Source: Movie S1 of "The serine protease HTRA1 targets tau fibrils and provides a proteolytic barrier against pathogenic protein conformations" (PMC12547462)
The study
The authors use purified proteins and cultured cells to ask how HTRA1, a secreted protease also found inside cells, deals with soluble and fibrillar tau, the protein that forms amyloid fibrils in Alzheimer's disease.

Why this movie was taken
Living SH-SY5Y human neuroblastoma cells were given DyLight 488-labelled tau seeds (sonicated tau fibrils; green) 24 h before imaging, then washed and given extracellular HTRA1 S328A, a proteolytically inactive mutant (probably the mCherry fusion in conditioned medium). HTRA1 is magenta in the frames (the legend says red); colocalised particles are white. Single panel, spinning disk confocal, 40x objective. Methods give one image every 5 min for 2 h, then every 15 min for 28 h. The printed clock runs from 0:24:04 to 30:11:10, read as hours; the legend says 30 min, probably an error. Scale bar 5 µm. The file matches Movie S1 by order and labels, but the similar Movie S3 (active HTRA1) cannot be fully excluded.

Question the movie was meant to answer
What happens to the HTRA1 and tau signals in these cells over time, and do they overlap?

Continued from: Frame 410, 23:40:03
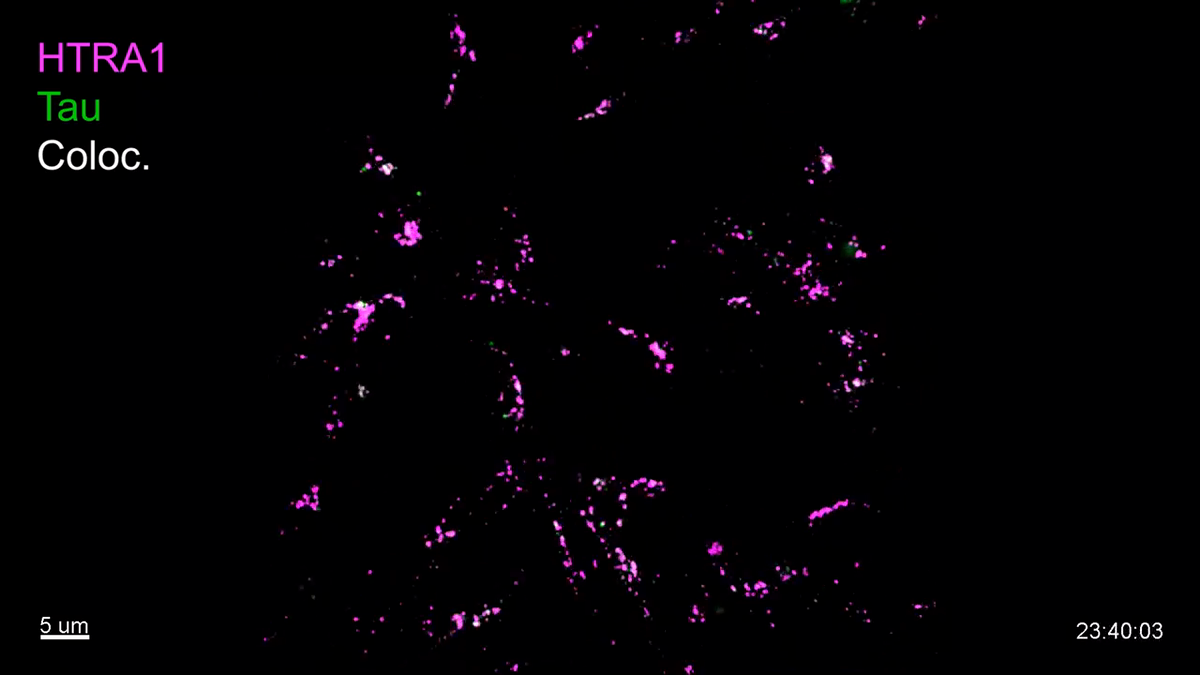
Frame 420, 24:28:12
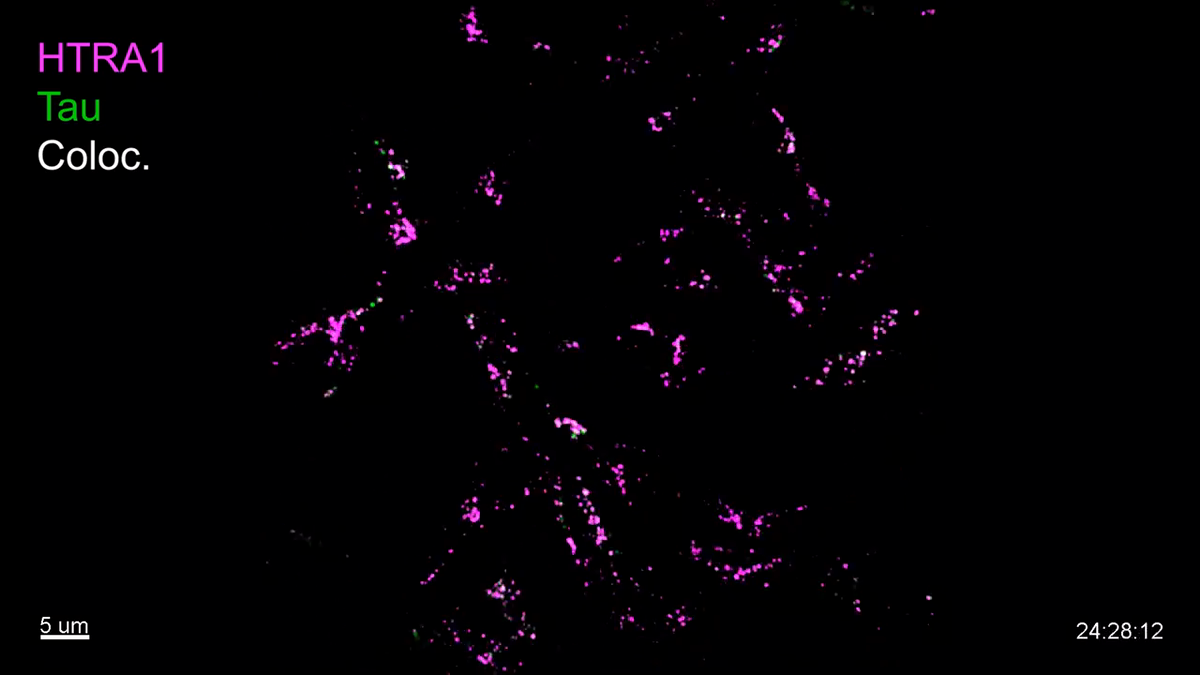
The cells hold a steady HTRA1 S328A load while tau keeps fading, by about a sixth since 23:40; what changes most is how their vesicles are arranged. Above the paired lower rows, scattered overlapping puncta gather from about 24:04, form a compact clump by 24:16, and have moved away by 24:28 with tau still at the edge. The rows stay behind, so the clump probably belongs to a separate migrating cell, although transport along a process could look similar. The central cell's row breaks into a loose chain, the upper-left cell's vesicles fan into branches, and two lower-right clumps spread into rows, which probably reflects cytoskeletal reshaping and vesicle transport.

Tau and overlap vanish everywhere at 23:52 to 23:58 and are back by 24:04, another missed tau exposure. The small left cell's HTRA1 cluster moves outward over the same images, lies against the edge of the field at 23:58 and is gone by 24:04. The cell has migrated out of view, so its disappearance is not degradation.

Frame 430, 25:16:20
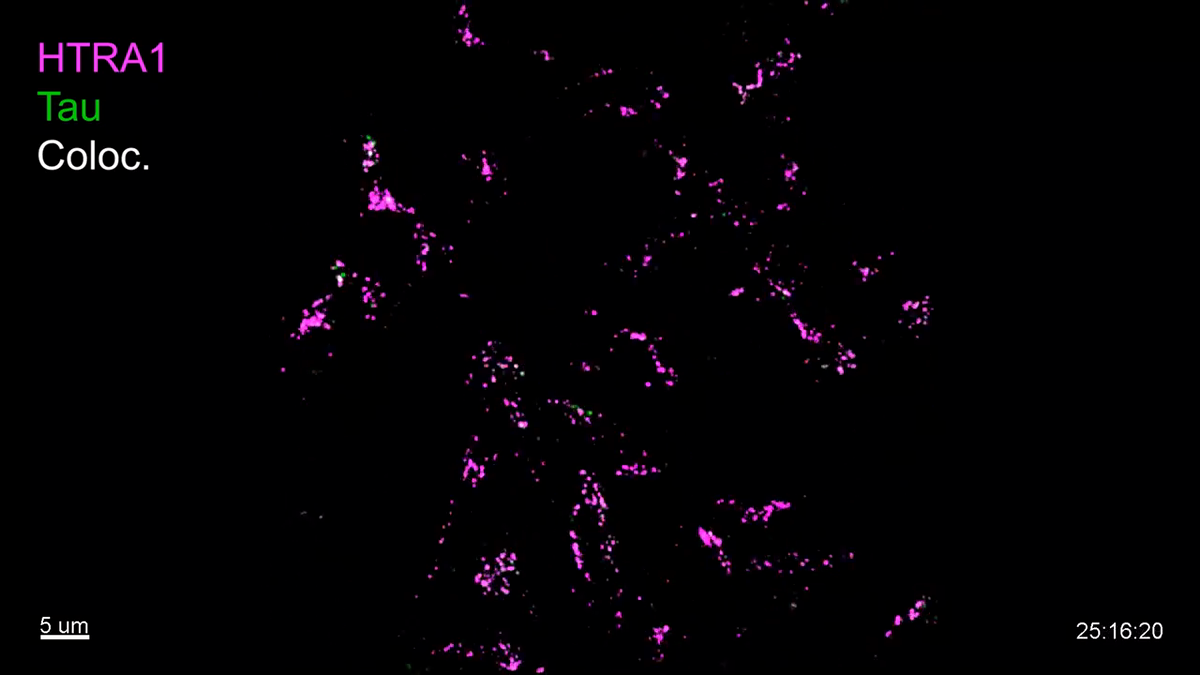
The cells' HTRA1 S328A signal edges up by several percent while tau, now about a seventh of its start, fades slowly; the visible changes are again mostly vesicle transport and cell movement. The compact clump above the paired lower rows stays close to where it was but loosens from about 24:52 into a sparse row. Several tau puncta without detectable HTRA1 stand out toward one end by 25:16, so close packing had not given all the tau equal access to HTRA1.

The outer-left cell's branched array resolves into two HTRA1-rich clusters by 25:04, with a small group of tau and overlapping puncta nearby. Its branches may have included a neighbouring cell's vesicles. The row between the upper-left cell and the central group turns and shifts next to the upper-left cell between 24:58 and 25:16, leaving the central chain behind; this favours a separate moving cell.

At the lower-right edge, a compact HTRA1-rich cluster emerges around 24:58, probably through a cell moving or coming into focus, since new uptake has been much slower.

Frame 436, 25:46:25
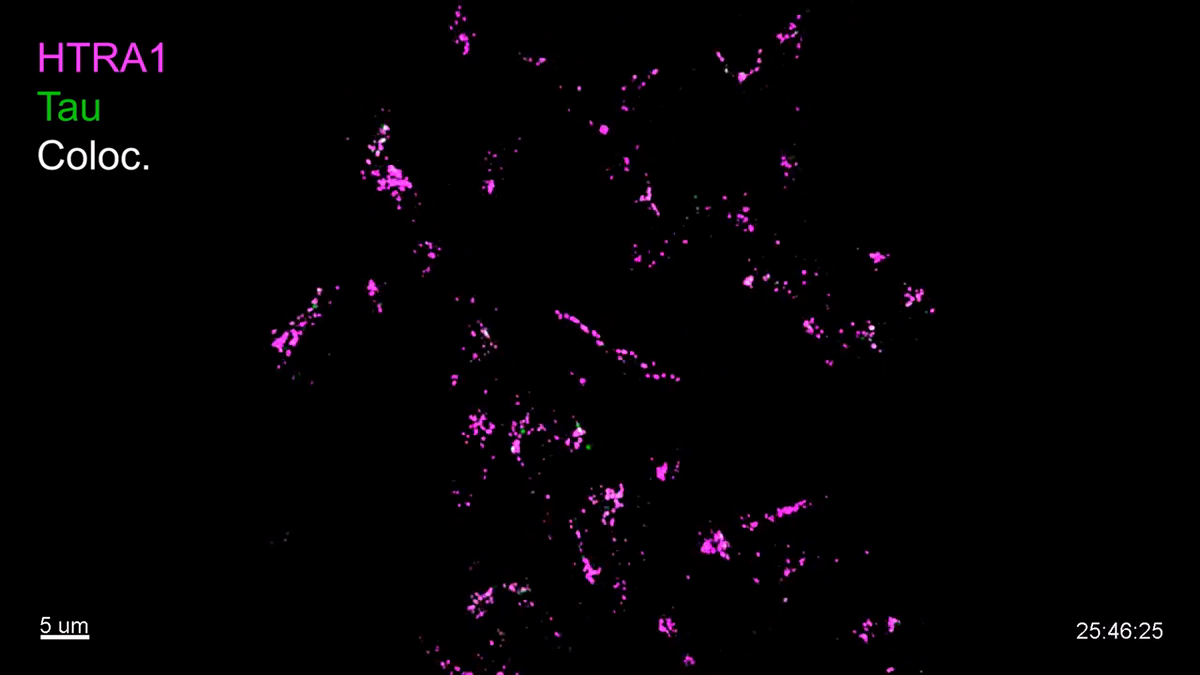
The cells' HTRA1 S328A load is nearly steady over this half hour and tau fades only slightly, so transport and shape change account for most of what happens. In the central cell, two short vesicle groups merge into a diagonal row by 25:28 and stretch by 25:46 into a nearly single-file chain over 10 µm long by the printed bar. Late endosomes or lysosomes threaded along microtubules in a thin process would look like this, though no membrane or microtubule marker shows it.

The sparse row with exposed tau puncta recompacts from 25:22. Overlap dominates its brightest spot by 25:28, but at least one tau punctum at its edge still lacks detectable HTRA1 at 25:46. Crowding could make separate vesicles appear to overlap, so this need not be new HTRA1 delivery.

At the outer left, the small tau-bearing group becomes continuous with the adjacent HTRA1-rich cluster by 25:46, making a shared cell more likely. Its overlap brightens around 25:28, then spreads into separate puncta, which suggests temporary packing rather than lasting fusion.

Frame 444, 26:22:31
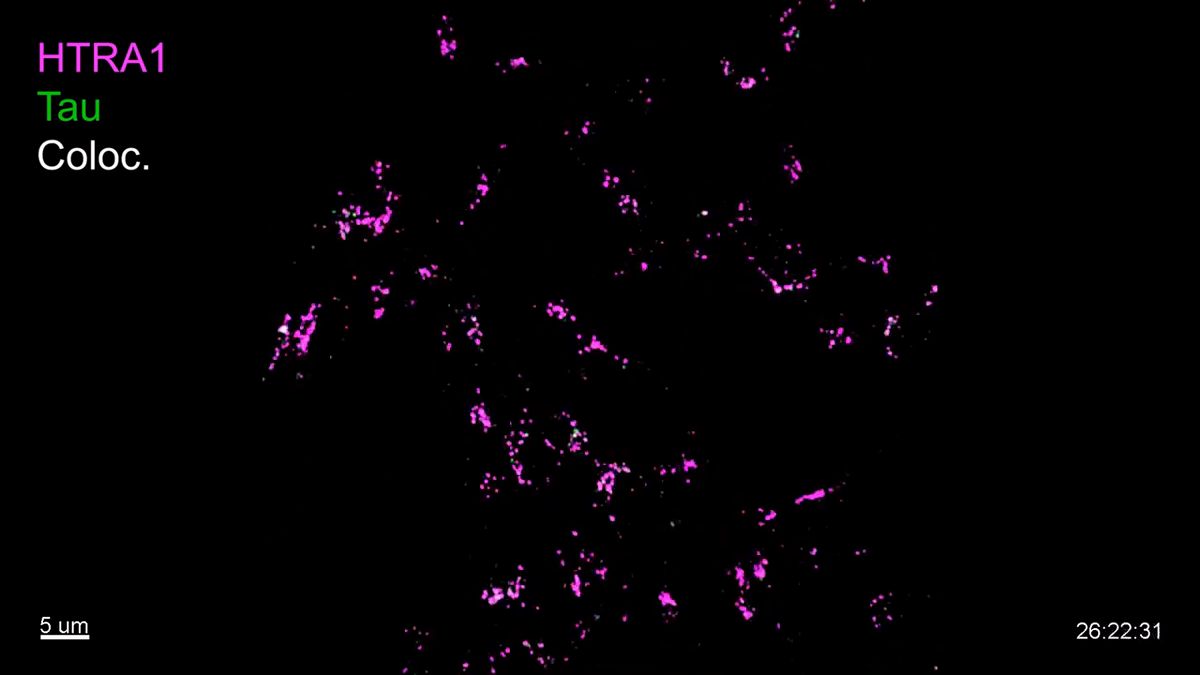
The cells hold a steady HTRA1 S328A load and regroup their vesicles while tau goes on fading, to about an eighth of its starting signal, with no cluster seen to empty abruptly. The central cell's single-file chain breaks into segments by 25:58, and these shorten into two separate clumps by 26:22. Since two groups had merged to form it, my reading of one thin process is weakened: two touching cells, or opposing transport along one process, would fit as well.

In the upper-left cell, a tight HTRA1-rich cluster opens into a broken ring around a dark centre by 26:10 to 26:16, then flattens into a band. The vesicles may briefly surround the nucleus as the cell reshapes. Tau-bearing puncta stay at one side throughout, some without detectable HTRA1 at 26:16, so vesicle mixing remains limited.

In the clump above the paired lower rows, tau puncta persist among HTRA1-rich ones. The lone punctum at its edge is no longer separate by 25:58, possibly drawn in, which would favour an intracellular seed.

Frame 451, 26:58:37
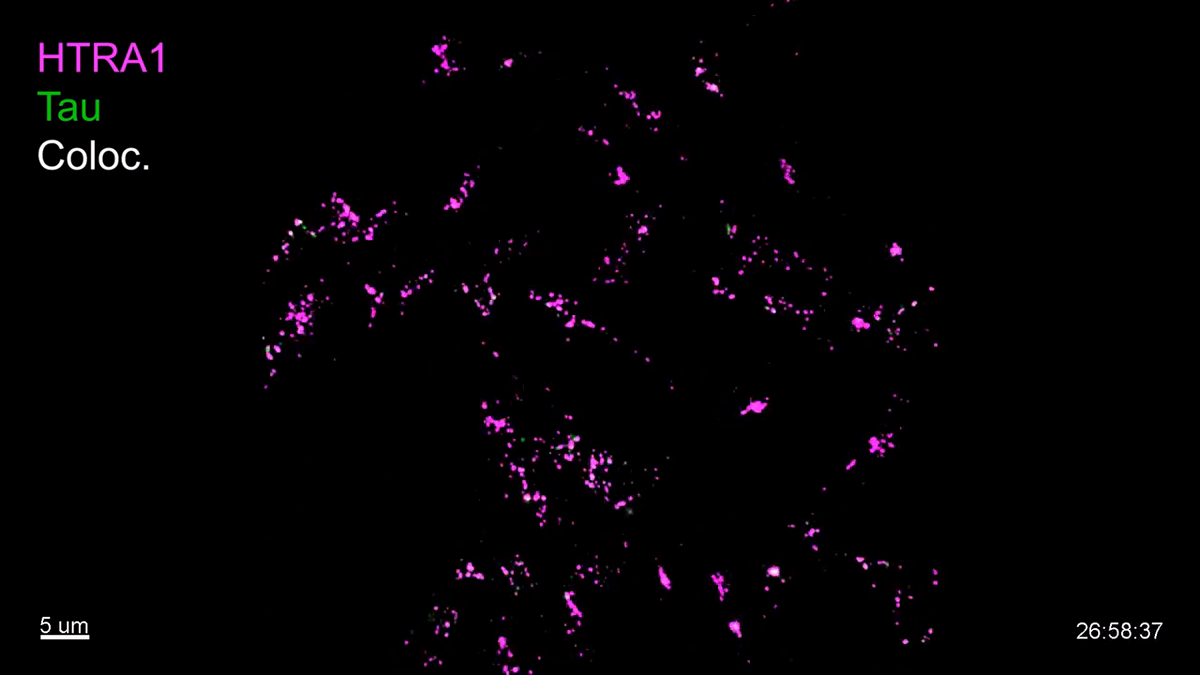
The cells change little in HTRA1 S328A load and tau fades a little further, while several cells migrate or reshape. Two HTRA1-rich clusters to the right of the central group, both with little detectable tau, each travel about 8 to 9 µm by the printed bar in the same direction by 26:58. One pulls away from the lower group, tightens into a rod by 26:34 and then into a clump, as expected if a migrating cell carries packed late endosomes or lysosomes.

In the upper-left cell, the tau-bearing side draws out into an arc by 26:46 and is nearly separate from the HTRA1-rich cluster by 26:58. I had assigned both to one cell; two touching cells, or a process, now fit as well. Limited mixing there may therefore reflect a cell boundary.

Below the moving clusters, a compact overlapping body stands out at 26:28 and persists as a smaller spot, probably through packing or focus. Beside the lower group, a faint tau patch without detectable HTRA1 drifts toward the cells, perhaps an extracellular seed or an HTRA1-poor vesicle.

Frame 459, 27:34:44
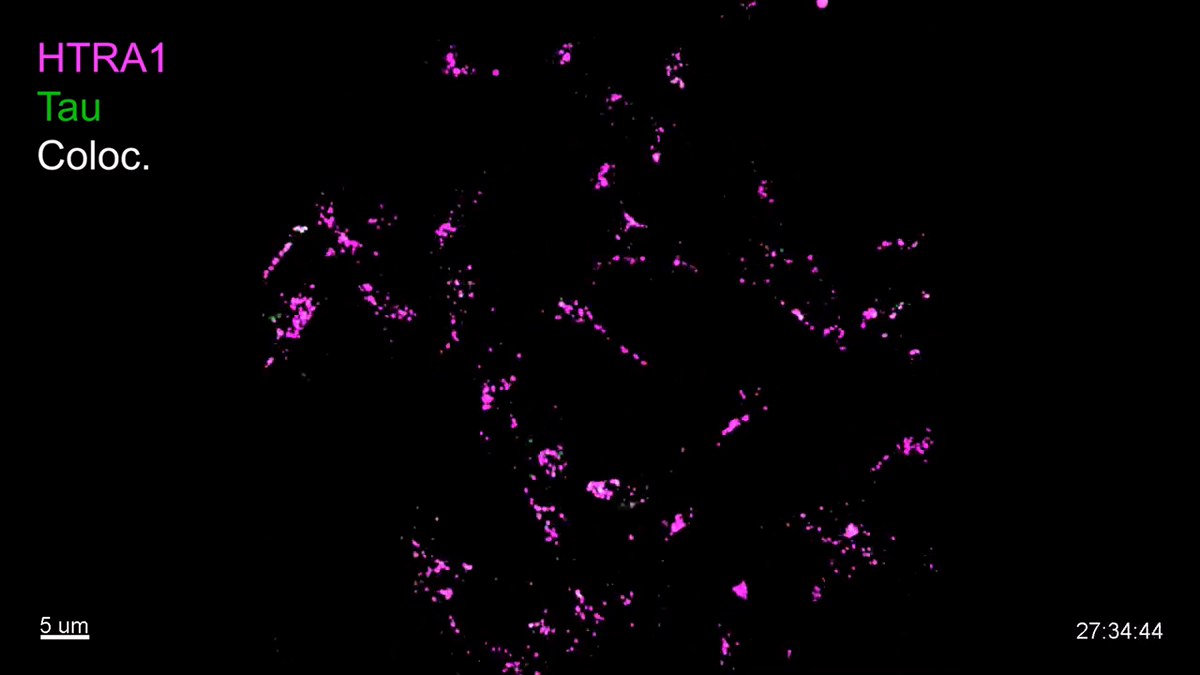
The cells' HTRA1 S328A signal is slightly higher and tau is down to about a tenth of its start, with motility, reshaping and vesicle transport explaining most visible changes. In the central cell, HTRA1-rich vesicles draw into a narrow line by 27:16, then separate into segments along the same path through 27:34, which again favours a thin process. The isolated HTRA1-rich cell nearby lengthens between 27:16 and 27:28. A few puncta trail toward the lower group at 27:22, perhaps carried in a process.

In the lower group, the tau-bearing cluster condenses by 27:16 and keeps strong overlap; crowding could contribute. It moves closer to the faint tau patch, which stays almost still, so the earlier approach may have been mainly cell movement. Still largely HTRA1-free, the patch could be an extracellular seed.

The upper-left arc becomes a continuous row clearly apart from its neighbour's cluster, strengthening the case for two cells or a process. Its tau-only puncta give way to an overlapping tip by 27:28, suggesting gathering or late mixing.

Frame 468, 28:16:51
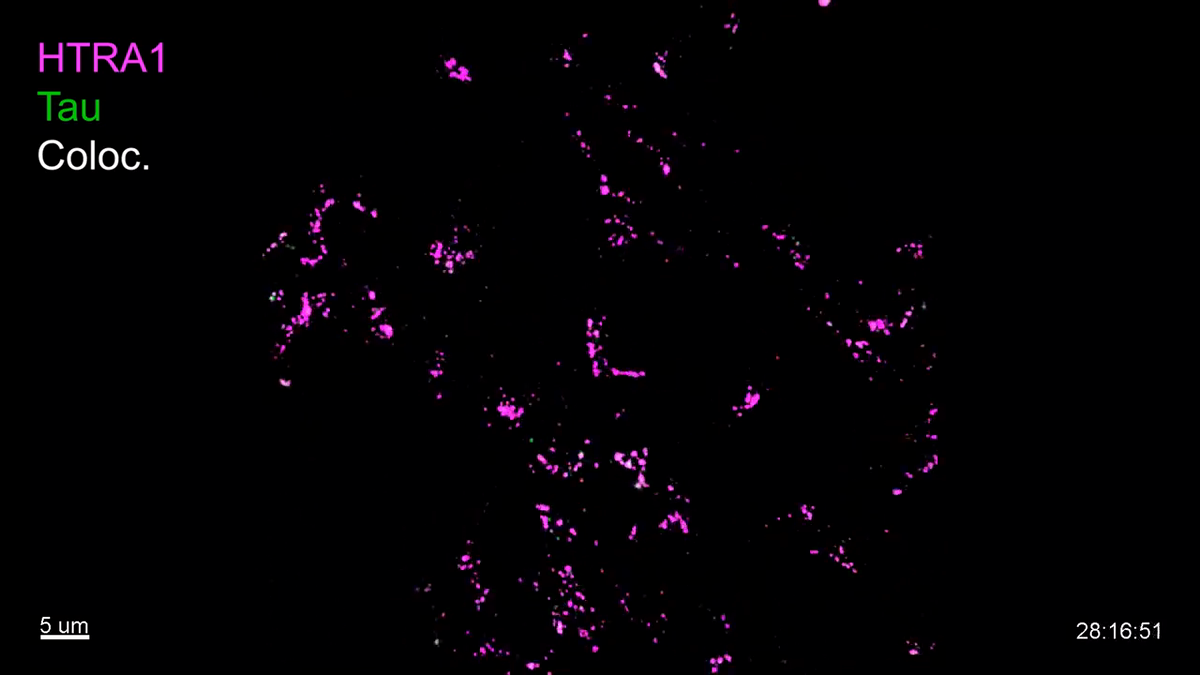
The cells keep HTRA1 S328A near its highest level while tau still fades, and vesicle rearrangement dominates. In the upper-left arc, the overlapping tip gives way to tau-only puncta by 28:04 to 28:10, and the row has broken up by 28:16. My suggestion of late mixing there is therefore weakened: separate vesicles had probably just gathered.

In the central cell, the HTRA1-rich segments draw into two rows meeting at a right angle from 28:04, sharpest at 28:16. A branching or bent process would look like this, as would two touching cells.

The lower group's tau-bearing cluster stays compact to about 28:10, then opens into several puncta, some still overlapping. Overlap surviving this spread argues against crowding alone and for tau and HTRA1 sharing vesicles. The faint tau patch beside it ends up at the cluster's edge as the cluster settles against it after 27:46, and a small tau-rich body with HTRA1 beside or over it is still there at 28:16. Contact explains that better than proven uptake.

At the lower right, the compact overlapping body disperses by 27:46 and its puncta thin out, probably as cells reshape or leave focus.

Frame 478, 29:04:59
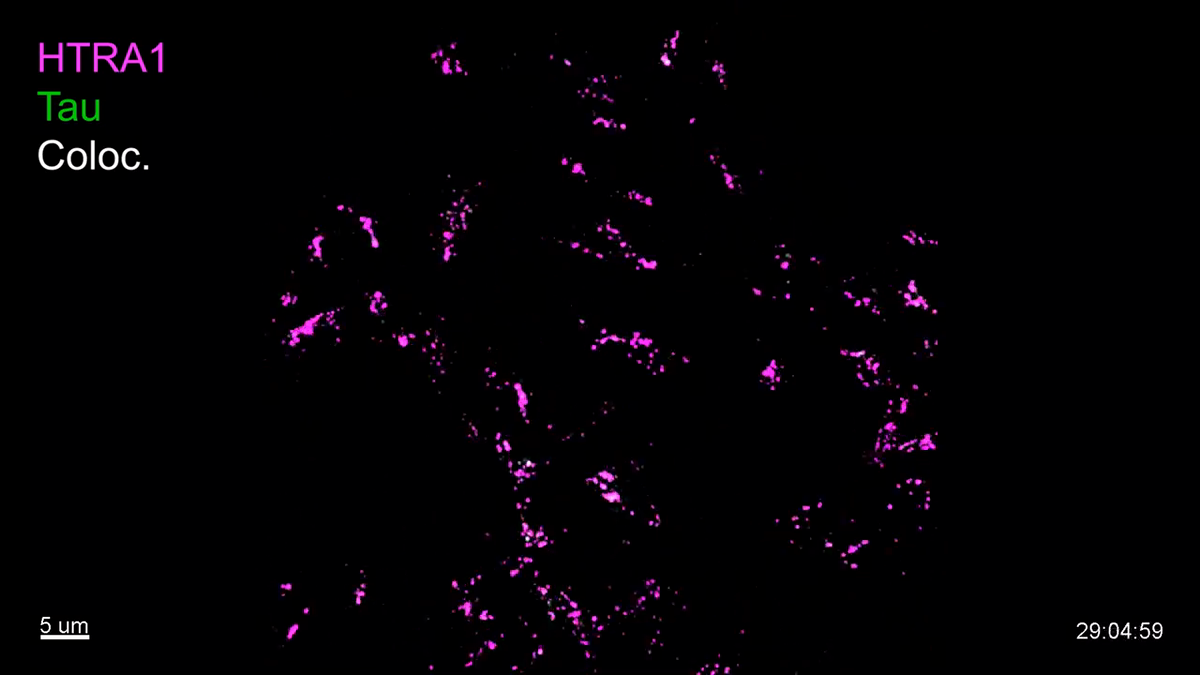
The cells keep a high HTRA1 S328A load while tau drops by about a fifth to well under a tenth of its start, and vesicle transport and migration still rearrange them. In the central cell, the two rows that met at a right angle smooth into one curve by 28:34 and a nearly straight line by 28:52, then loosen into shorter groups. One bent process straightening explains this better than the branching or two touching cells I also offered, though no membrane is visible.

To the left of the lower group, a tau-bearing arc gathers by 28:40, with a tau punctum still lacking detectable HTRA1 beside it. By 28:58 puncta form a chain down into the lower group, which splits by 29:04 into clumps containing strong overlap. The lower group's other tau-bearing cluster recompacts by 28:52 and keeps its overlap, supporting shared vesicles.

At the outer left, the tau-bearing row slides across the edge of the field: its overlapping tip is at the border by 28:28, and a last tau punctum without detectable HTRA1 is still there to 28:52. These tau-rich vesicles leave view with their cell, so this is not clearance, and it accounts for part of the drop in tau.

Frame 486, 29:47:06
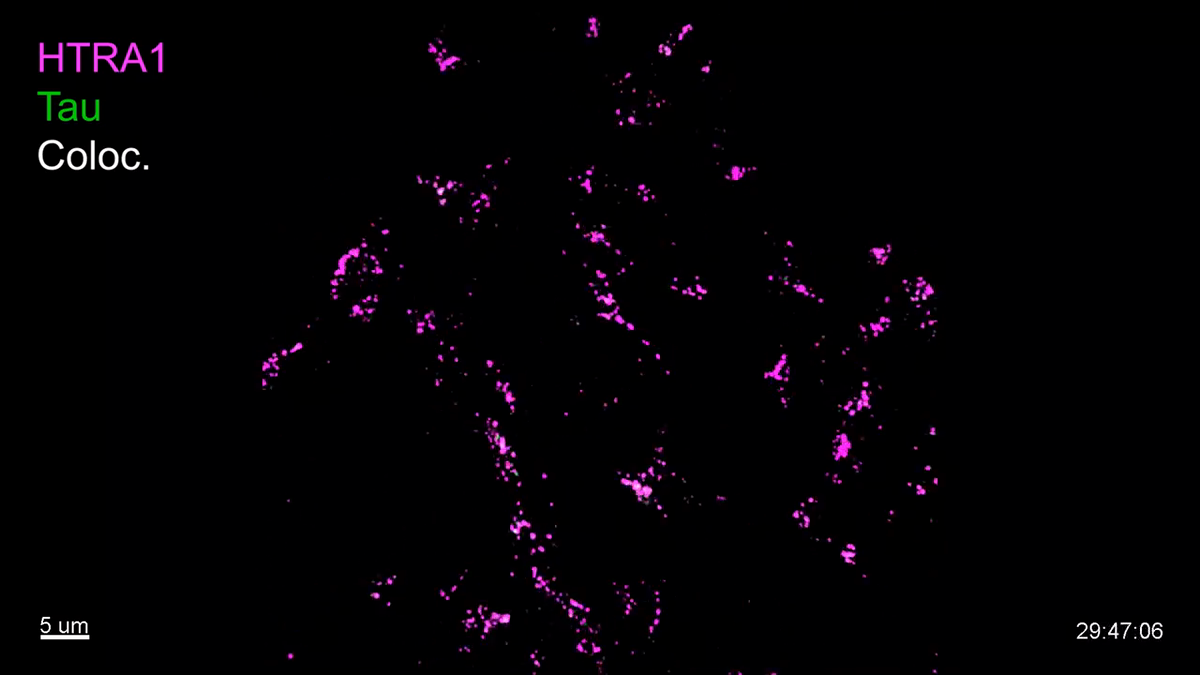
The cells hold HTRA1 S328A nearly steady with only faint tau left, mostly inside HTRA1-positive puncta, and reshaping and vesicle transport still dominate. In an HTRA1-rich upper-left cell, two vesicle groups join into an arch by 29:23 and a broken ring by 29:29, then crowd along one side by 29:41. Lysosomes redistributing around the nucleus could do this. By the printed bar the ring is only about 7 µm across, small for a nucleus, but the bar may understate size: if the fields match, rounded cells in the study's PBS control would be only about 5 µm wide.

The tau-bearing clumps above the lower group align into a chain by 29:23. An HTRA1-rich rod and an overlap-rich cluster stay distinct within it at 29:29, so alignment has not mixed their contents; a shared process or touching cells would fit. The other tau-bearing cluster shifts about 3 to 4 µm and changes shape, yet its overlap travels along, again supporting shared vesicles.

The central row tilts by 29:23 and lies end to end with its neighbour by 29:41, so its outline may have included two touching cells after all.

